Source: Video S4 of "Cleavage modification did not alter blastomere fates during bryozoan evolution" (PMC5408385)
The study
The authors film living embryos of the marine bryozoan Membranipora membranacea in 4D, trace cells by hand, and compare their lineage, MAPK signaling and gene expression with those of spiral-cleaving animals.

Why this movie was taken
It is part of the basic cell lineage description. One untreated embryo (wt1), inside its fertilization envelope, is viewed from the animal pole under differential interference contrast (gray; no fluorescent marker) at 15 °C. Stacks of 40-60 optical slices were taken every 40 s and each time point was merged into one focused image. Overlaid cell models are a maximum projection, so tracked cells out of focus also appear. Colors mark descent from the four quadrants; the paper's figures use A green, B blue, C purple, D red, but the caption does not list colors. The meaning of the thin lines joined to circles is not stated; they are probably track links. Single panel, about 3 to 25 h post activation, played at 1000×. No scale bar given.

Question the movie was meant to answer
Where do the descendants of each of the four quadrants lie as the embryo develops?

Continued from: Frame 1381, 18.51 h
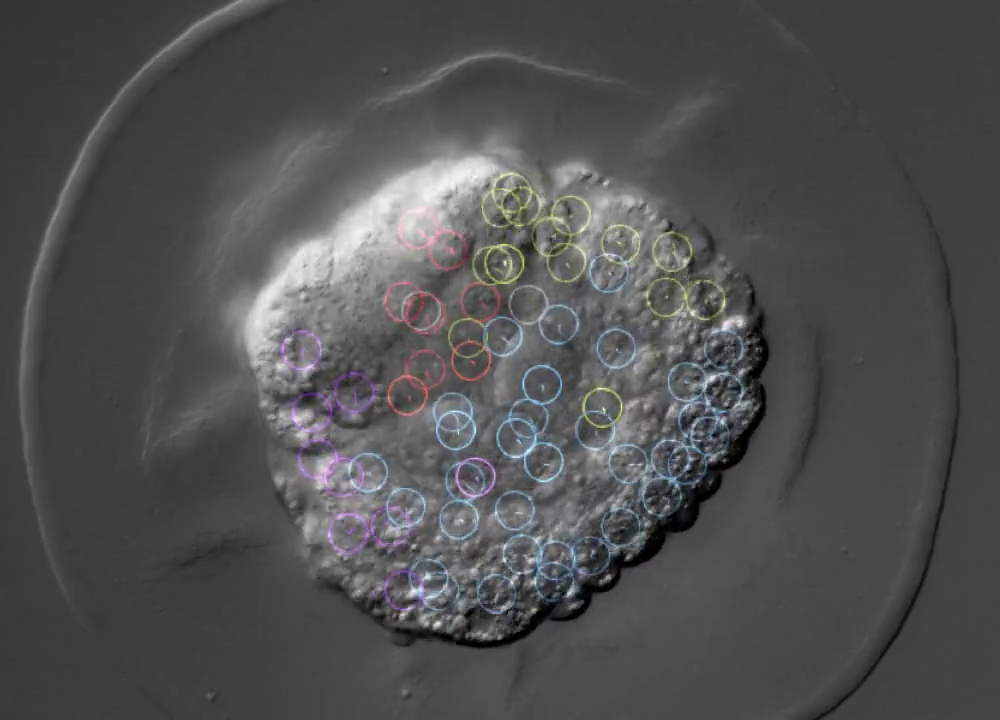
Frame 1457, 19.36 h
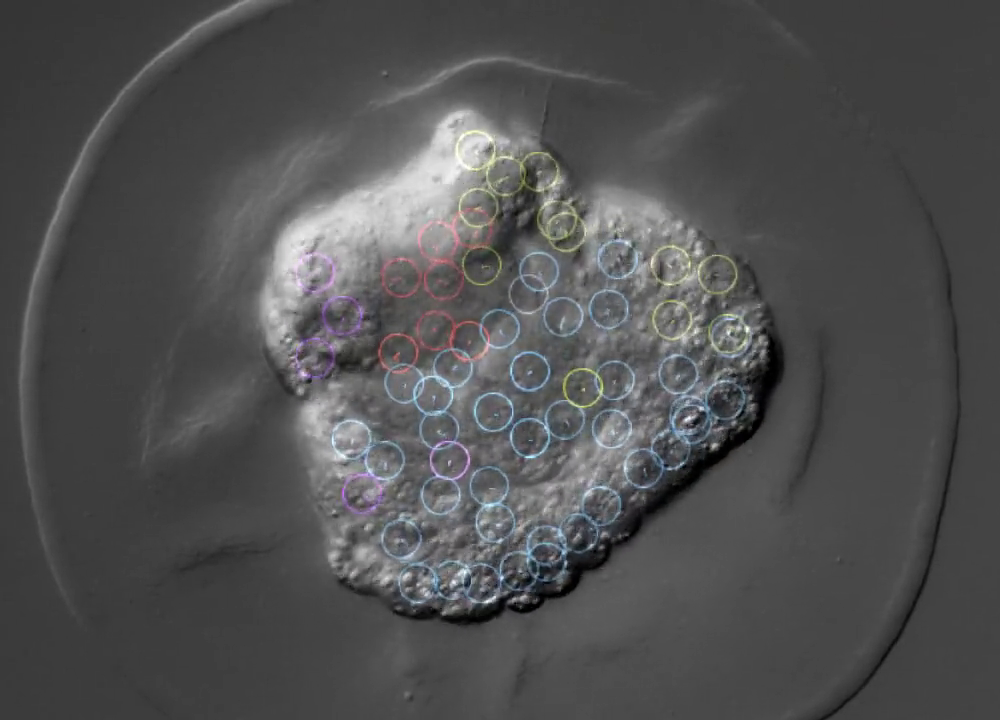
The embryo is changing from a rounded disc into a lobed body, and the folding is concentrated around D. The clefts already present on C's and A's sides deepen, A's through about 19.2 h. From about 19.1 h D's free edge draws inward, leaving C's outer cells on a rounded lobe and A's on a knob. The paired clefts suggest a bilateral axis running from B to D. D had already divided later than its counterparts near the animal pole; its margin now behaves differently in shape as well.

The deepening takes some 40 minutes on top of clefts about two hours old, so sustained tissue folding, probably by actomyosin contraction, fits better than a muscle twitch, although a tilt could exaggerate it. A's tracks move outward with the knob while D's stay grouped, so cells are carried with the sheet.

B's rim has flattened, its scallops fading into a straighter row. Several C and A tracks end, probably because tracing stopped. A fine projection from A's knob may be a cilium, but the frames cannot confirm it.

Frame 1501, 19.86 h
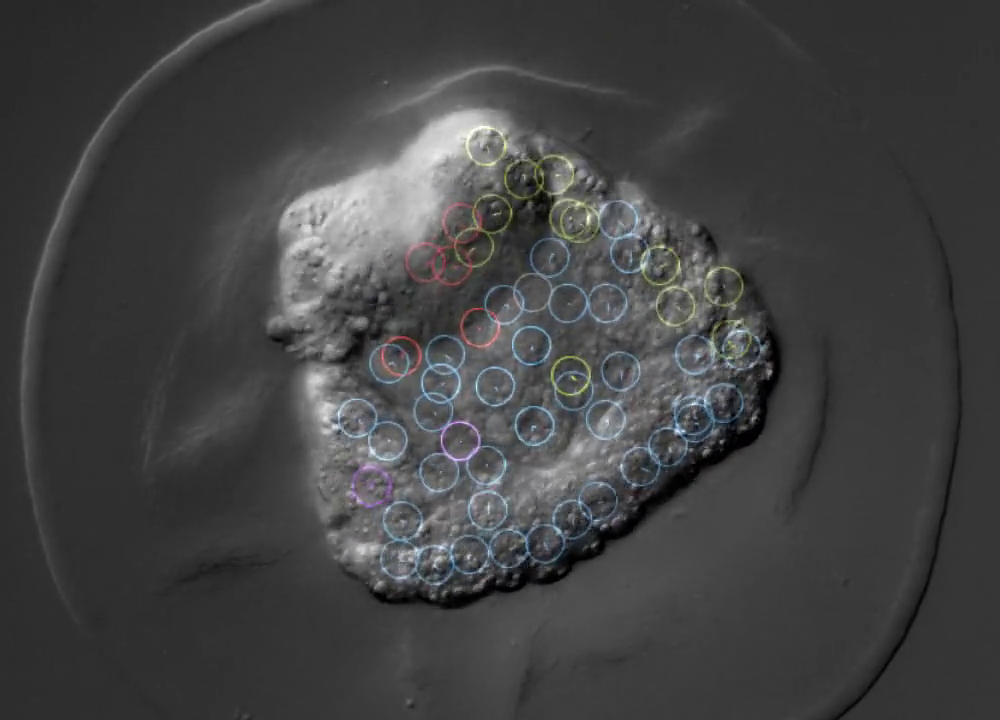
The embryo keeps remodelling around D, but the folding is not settling symmetrically. A's notch fills in gradually, leaving a nearly straight margin, and two B tracks move outward to sit beside A's cells there. The cleft beside C's lobe persists, and the lobe changes from smooth and rounded to blunt and knobby. This weakens my reading of paired clefts marking a B-D axis: A's notch was transient. The sheet may be relaxing on one side while still folding on the other, or the body may be tilting.

Fine projections from A's knob change in number and angle and appear as a pair at times, which strengthens the case for cilia, though beating is too fast to follow at this sampling.

Inside B's scalloped rim, a curved ridge sharpens and separates the marginal row from the inner field. This fits a forming ciliated band around an apical territory, but neither identity is shown. C's lobe tracks vanish by 19.78 h, some D tracks earlier; ended tracing is likelier than cell loss.

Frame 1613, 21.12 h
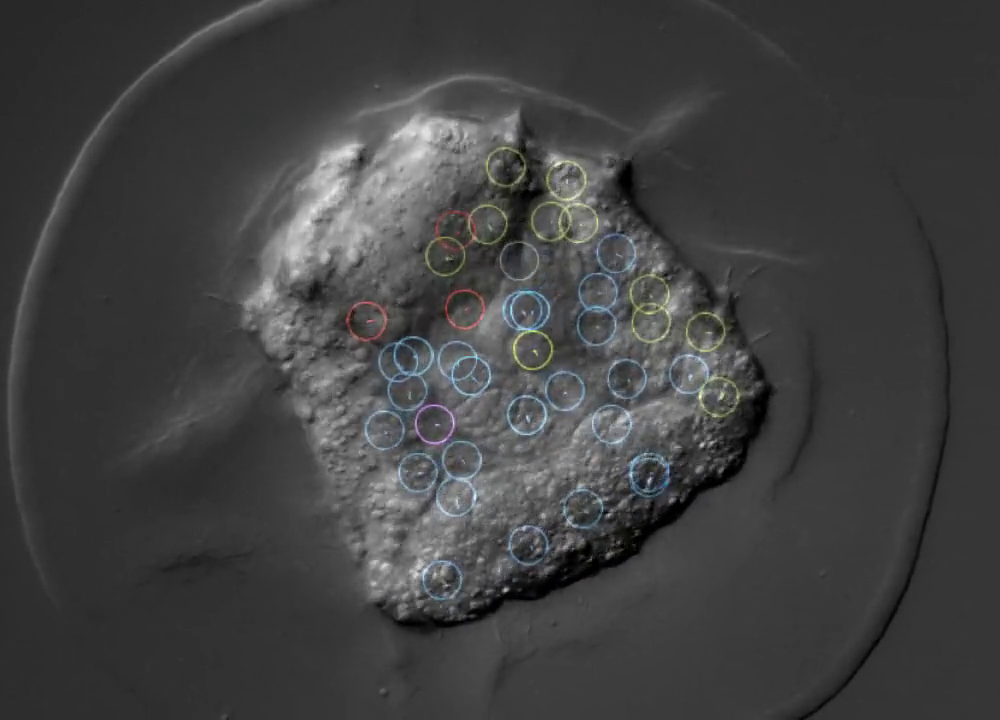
The embryo reverses much of its earlier folding and becomes an angular body. D's free edge first indents further, throwing A's knob into a sharper peak by about 20.3 h. From about 20.5 h the tissue between A and C fills outward into a broad dome, and the cleft beside C's lobe is nearly gone by 20.9 h. The D-centred clefts were therefore transient and do not by themselves prove a lasting axis. Relaxing cortical contraction could explain the reversal, as could internal pressure or tilt.

Pointed corners persist near C's and A's outer cells, while B's scallops smooth out. Fine bristles now project from several corners, which strengthens the case for cilia, although some peaks lie beside envelope wrinkles and could be tethered there.

The isolated A-coloured marker keeps moving toward D, in among inner B markers. A companion recording of this same embryo follows this cell and names it 4aA1, an anterolateral mesodermal cell that migrates from the vegetal side near the corona to the animal side near the apical organ. Its approach to the B markers is thus a deep cell passing through another quadrant's territory; the projection hides its change of depth. B's rim markers thin out while the rim itself stays intact, so tracing probably ended.

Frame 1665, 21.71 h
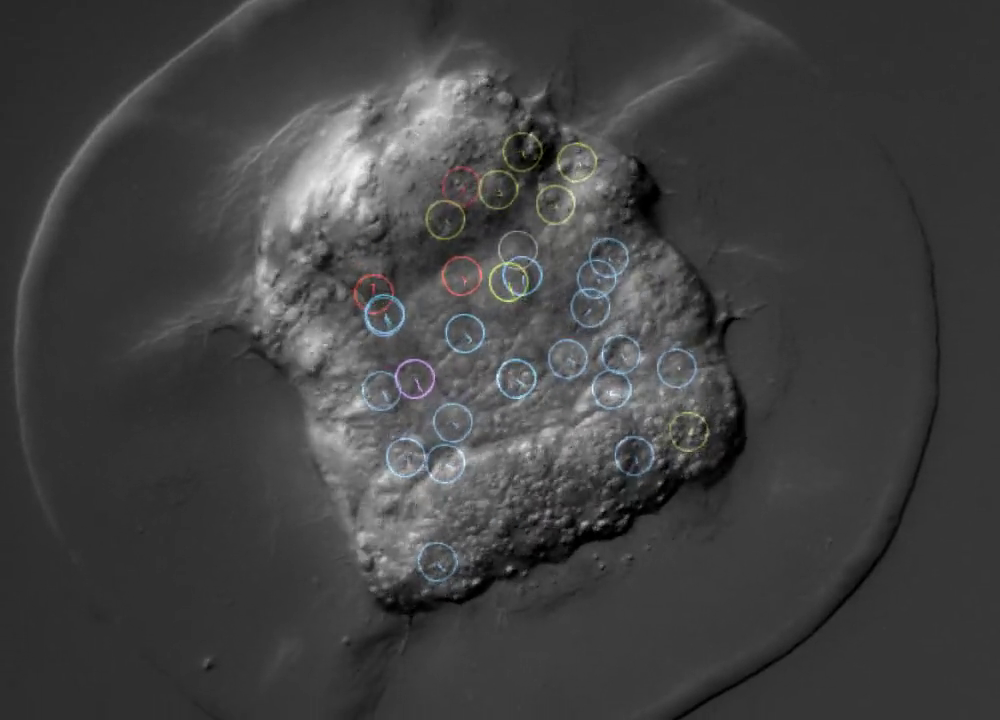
The embryo's B margin becomes a distinct band while the body lengthens only slightly, by about 2%, along the line from B's rim to D's free edge. The dome between A and C pushes further outward and turns knobby. Inner D and B cells shift the same way, and further than B's outermost track, so tissue seems to be stretching as well as drifting. Epithelial rearrangement or internal pressure could drive this; tilt could add to it.

The ridge behind B's margin, first clear on A's side, extends toward C and by 21.6 h spans nearly the whole width. This strengthens the case for a forming ciliated band. A's pointed corner rounds off as A's flank draws inward, forming a waist. Fine bristles remain at that flank, but beating is unresolved.

The migrating A cell (4aA1) moves toward D faster than the tissue around it: it starts on the B-band side of a nearly overlapping B pair and ends beside that pair. This change of neighbours is what active migration predicts, although the cells may lie at different depths. Many A and B tracks end without visible cell loss, so tracing probably stopped.

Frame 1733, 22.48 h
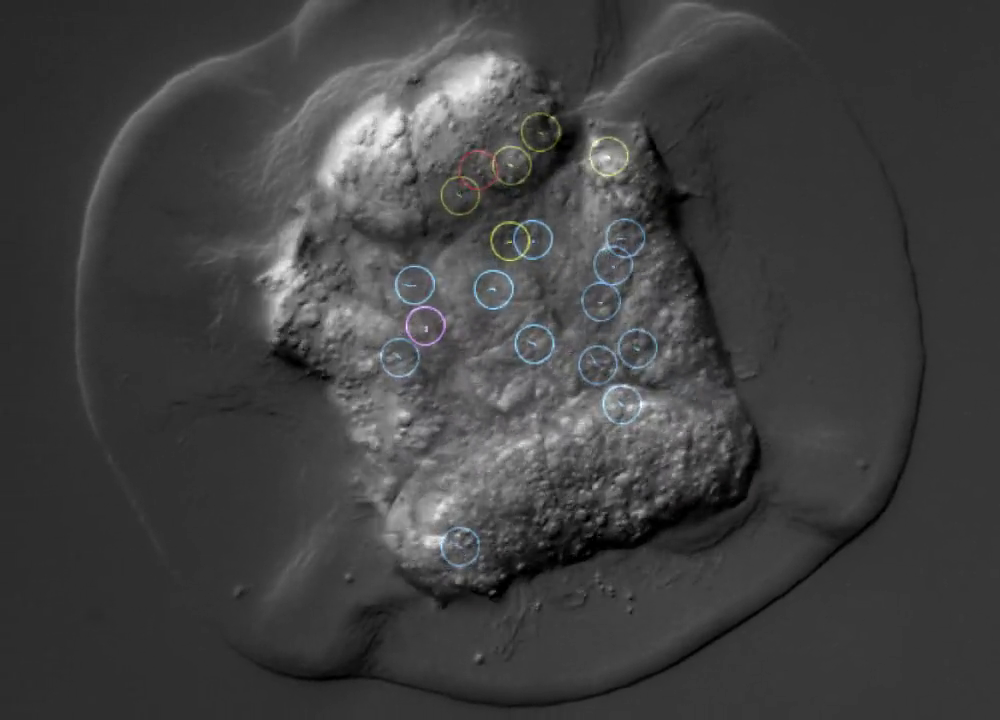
The embryo folds into distinct lobes as it lengthens, growing about 8% longer along the B-D line. The dome between A and C becomes a discrete, creased lobe: a groove undercuts its inner edge by about 22.0 h, then deepens and curves round toward C's side, whose corner stays behind as a rough, ridged shoulder. A cleft also opens beside A's corner and leaves three A tracks on the lobe and one across the gap, so this tissue boundary cuts through A's descendants and does not follow a quadrant border.

Inner B tracks move further toward the lobe than the lobe or B's outermost track does. Tissue may be shortening into the groove while the field behind B's band stretches; a tilt of deep cells could mimic this. Epithelial bending by apical contraction is a plausible cause, but is not visible. The migrating A cell now lies just inside the lobe's groove.

B's band rounds into a thick roll with a sharper inner edge, still consistent with a forming corona. A's waist straightens, so it was transient. The envelope narrows and buckles around the embryo. More A, B and D tracks end, with no visible cell loss.

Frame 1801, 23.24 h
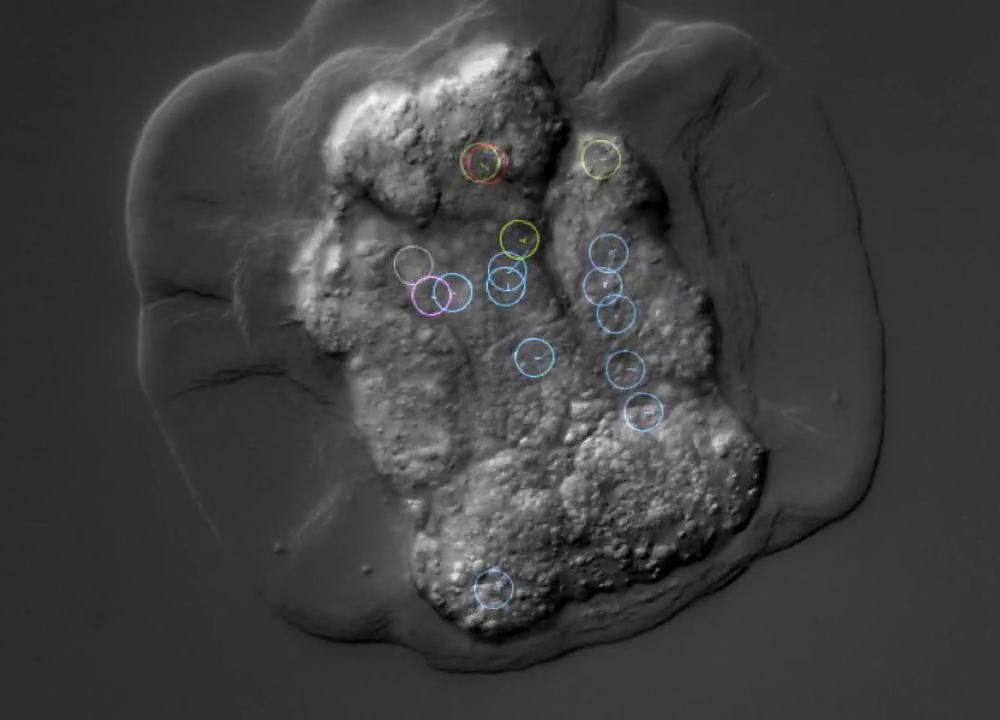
The embryo goes through its strongest lengthening so far, about 12% longer along the B-D line and 11% narrower across it, while dividing into lobes around a central field. D's lobe forms one end and B's band the other. The cleft beside A's corner lengthens steadily toward B, setting off A's flank as a separate fold. From about 22.7 h a shallower groove marks off the flank on C's side. The paired grooves run roughly along the B-D line and again support a bilateral axis. In other recordings of this species, two opposite four-cell blastomeres form the left and right sides and another forms posterior structures (PMC5104510), so with A and C on the flanks the B-D line is probably anteroposterior. Apical constriction is a plausible driver of the grooves, though a tilt could exaggerate the relief.

Inner B tracks and the C-coloured marker gather between the grooves while other B tracks line up along A's flank, so B's descendants contribute to both territories. B's outermost track moves away from D, as the lengthening predicts. After about 22.9 h B's band loses its sharp inner edge and becomes coarse and knobby, so the smooth roll was transient and the corona reading is less secure. The envelope narrows further around the embryo. An uncoloured marker of unknown ancestry appears near the C-coloured one; several tracks end without visible cell loss.

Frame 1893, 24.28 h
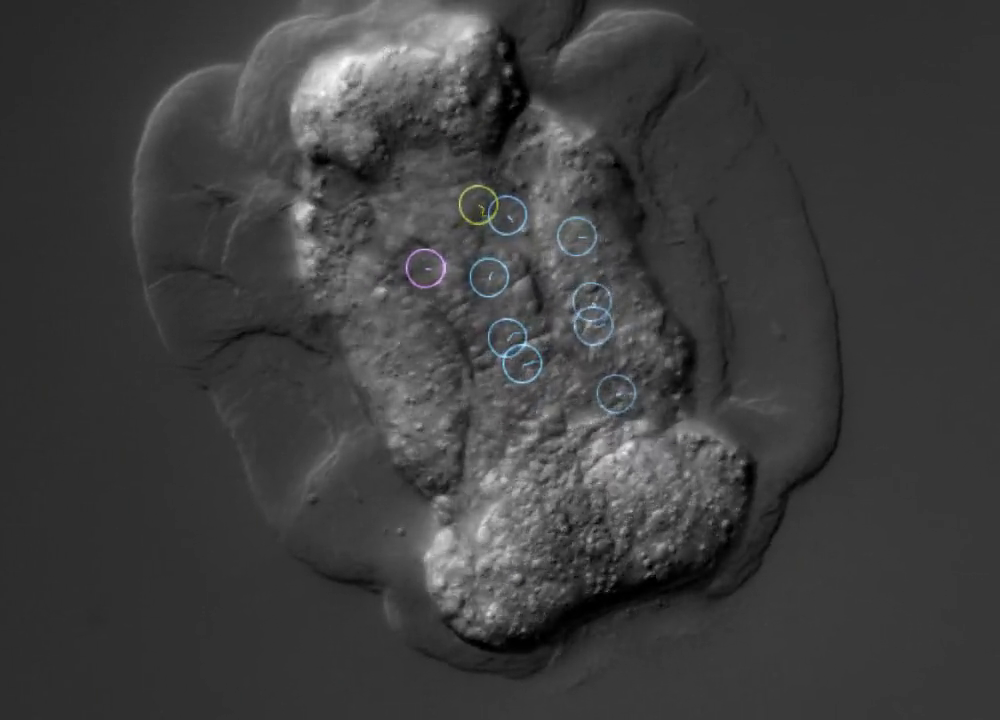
The embryo keeps lengthening along the B-D line and narrowing across it, and now resembles a compact bilateral body with a lobe at each end. D's lobe smooths from a creased shape into a single block. B's band, cobbled until about 23.8 h, draws in at its inner corners to become a discrete, faintly two-lobed end. This shape strengthens the bilateral axis better than the grooves do: A's cleft stopped deepening and shallowed from about 23.6 h, while C's groove sharpened. Relaxation on one side is plausible, but tilt remains an alternative.

B's descendants now form two rows along this axis, one in the central field and one on A's flank, as expected if cells are rearranging during elongation. One B track in each row appears to double, near 23.7 h on the flank and 24.1 h centrally, suggesting that division continues during shaping, although overlapping tracks could separate the same way. D's last track, B's outermost one and others end without visible cell loss. No larval organ can be identified yet.

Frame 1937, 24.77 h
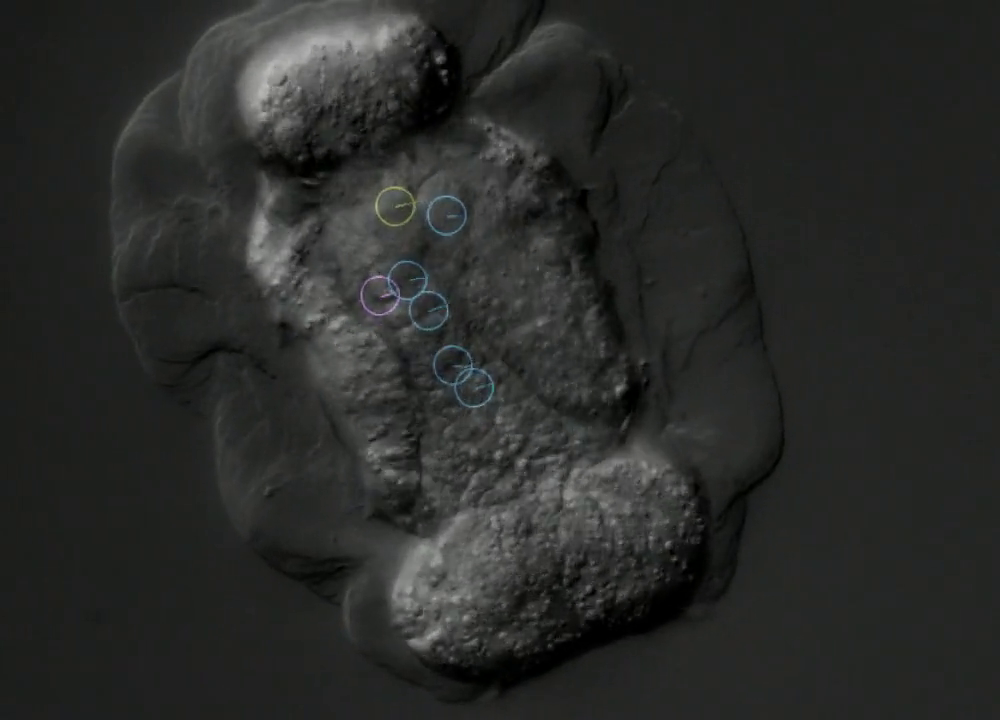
The embryo's two ends round up while the tissue between them reorganizes into broader folds. D's lobe becomes a smooth oval, and B's end loses its midline dent by about 24.6 h, so its two-lobed look was transient. The lobes move slightly apart, fitting continued lengthening. From about 24.6 h A's flank broadens into a swollen fold with a curved inner edge, while C's flank narrows. Epithelial bending or internal pressure could drive this, as could a roll that exposes more of A's flank.

The central A and upper B tracks separate as A's shifts toward C's side. The central B row now lies in a strip between the two flanks, still aligned with the B-D line. One B track there doubles at 24.7 h and its markers separate, probably another division during shaping.

B tracks on A's flank end, so the remaining tracks place B descendants centrally but cannot map all four quadrants. The dimming is the movie fading out.

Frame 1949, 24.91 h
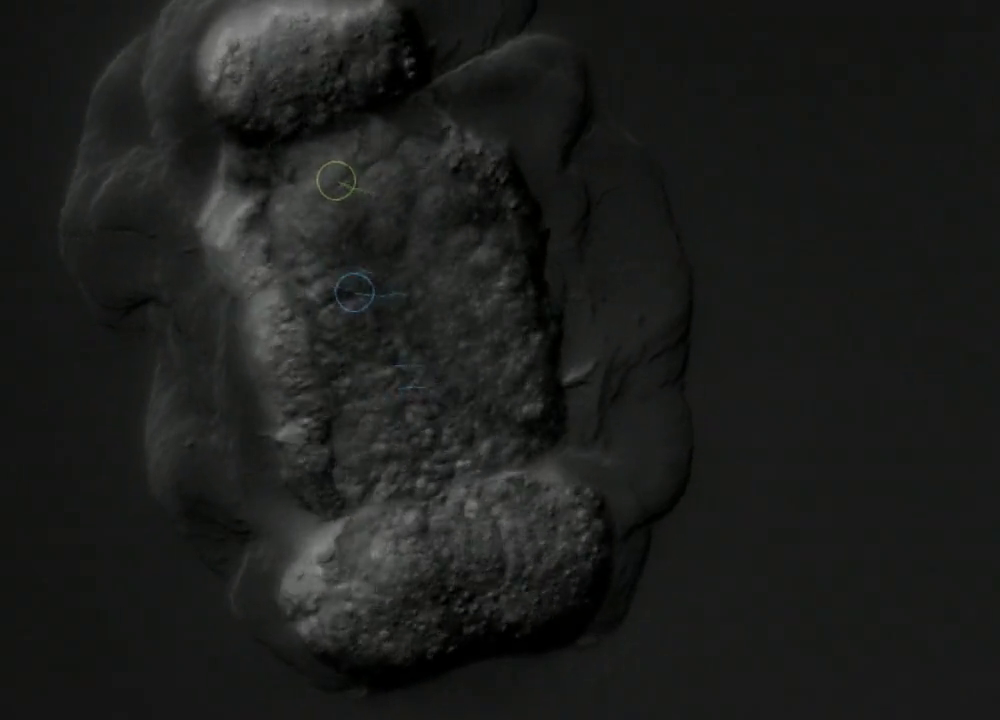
The embryo keeps its elongated shape, with D's lobe and B's end still rounded and about as far apart as before, so lengthening has paused over these eight minutes. The larger change is movement: the embryo and its envelope shift together while the B-D axis swings a little. The remaining tracks trail longer lines opposite to this shift, which fits drift of the whole embryo better than cells migrating within it. Ciliary beating could contribute, but none is resolved.

The curved groove along A's swollen flank is nearly gone by 24.84 h, leaving that flank continuous with the central field, while C's flank narrows to a strip. A roll toward C's side would explain both, although the fold could also be relaxing. The A fold I described was therefore not a stable boundary.

The other tracks end, two leaving their lines behind over intact tissue, so tracing stopped without visible cell loss. One A-coloured and one B track remain, so final quadrant territories and larval organs cannot be assigned.

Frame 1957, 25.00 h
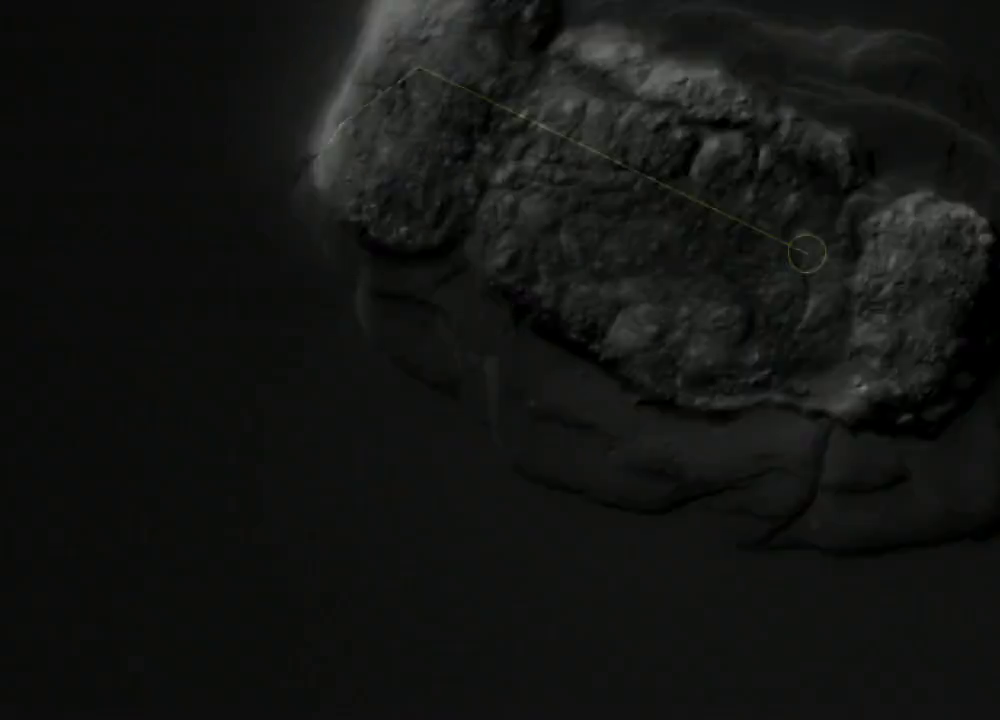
The embryo keeps its two-ended body but turns abruptly as a whole, within about three minutes. The one remaining A-coloured track, last seen beside D's lobe, now lies beside the smaller end. If that track is correct, the body has swung roughly a quarter turn or slightly more, clockwise, with the larger B end trailing. The track's line records this as two large jumps, far too fast for cell migration.

The envelope appears to have turned too, its wide side still next to A's flank. Ciliary propulsion of embryo and envelope together is plausible, since such embryos become ciliated swimmers, but a disturbance of the dish would look the same.

Deeper folds now show along C's flank and rounded mounds on A's side. Contrast here depends on orientation and the body may have rolled, so new folding cannot be claimed.

B's last track ended before the turn. Quadrant descent was thus followed well through cleavage, but the movie leaves their final larval territories unresolved.

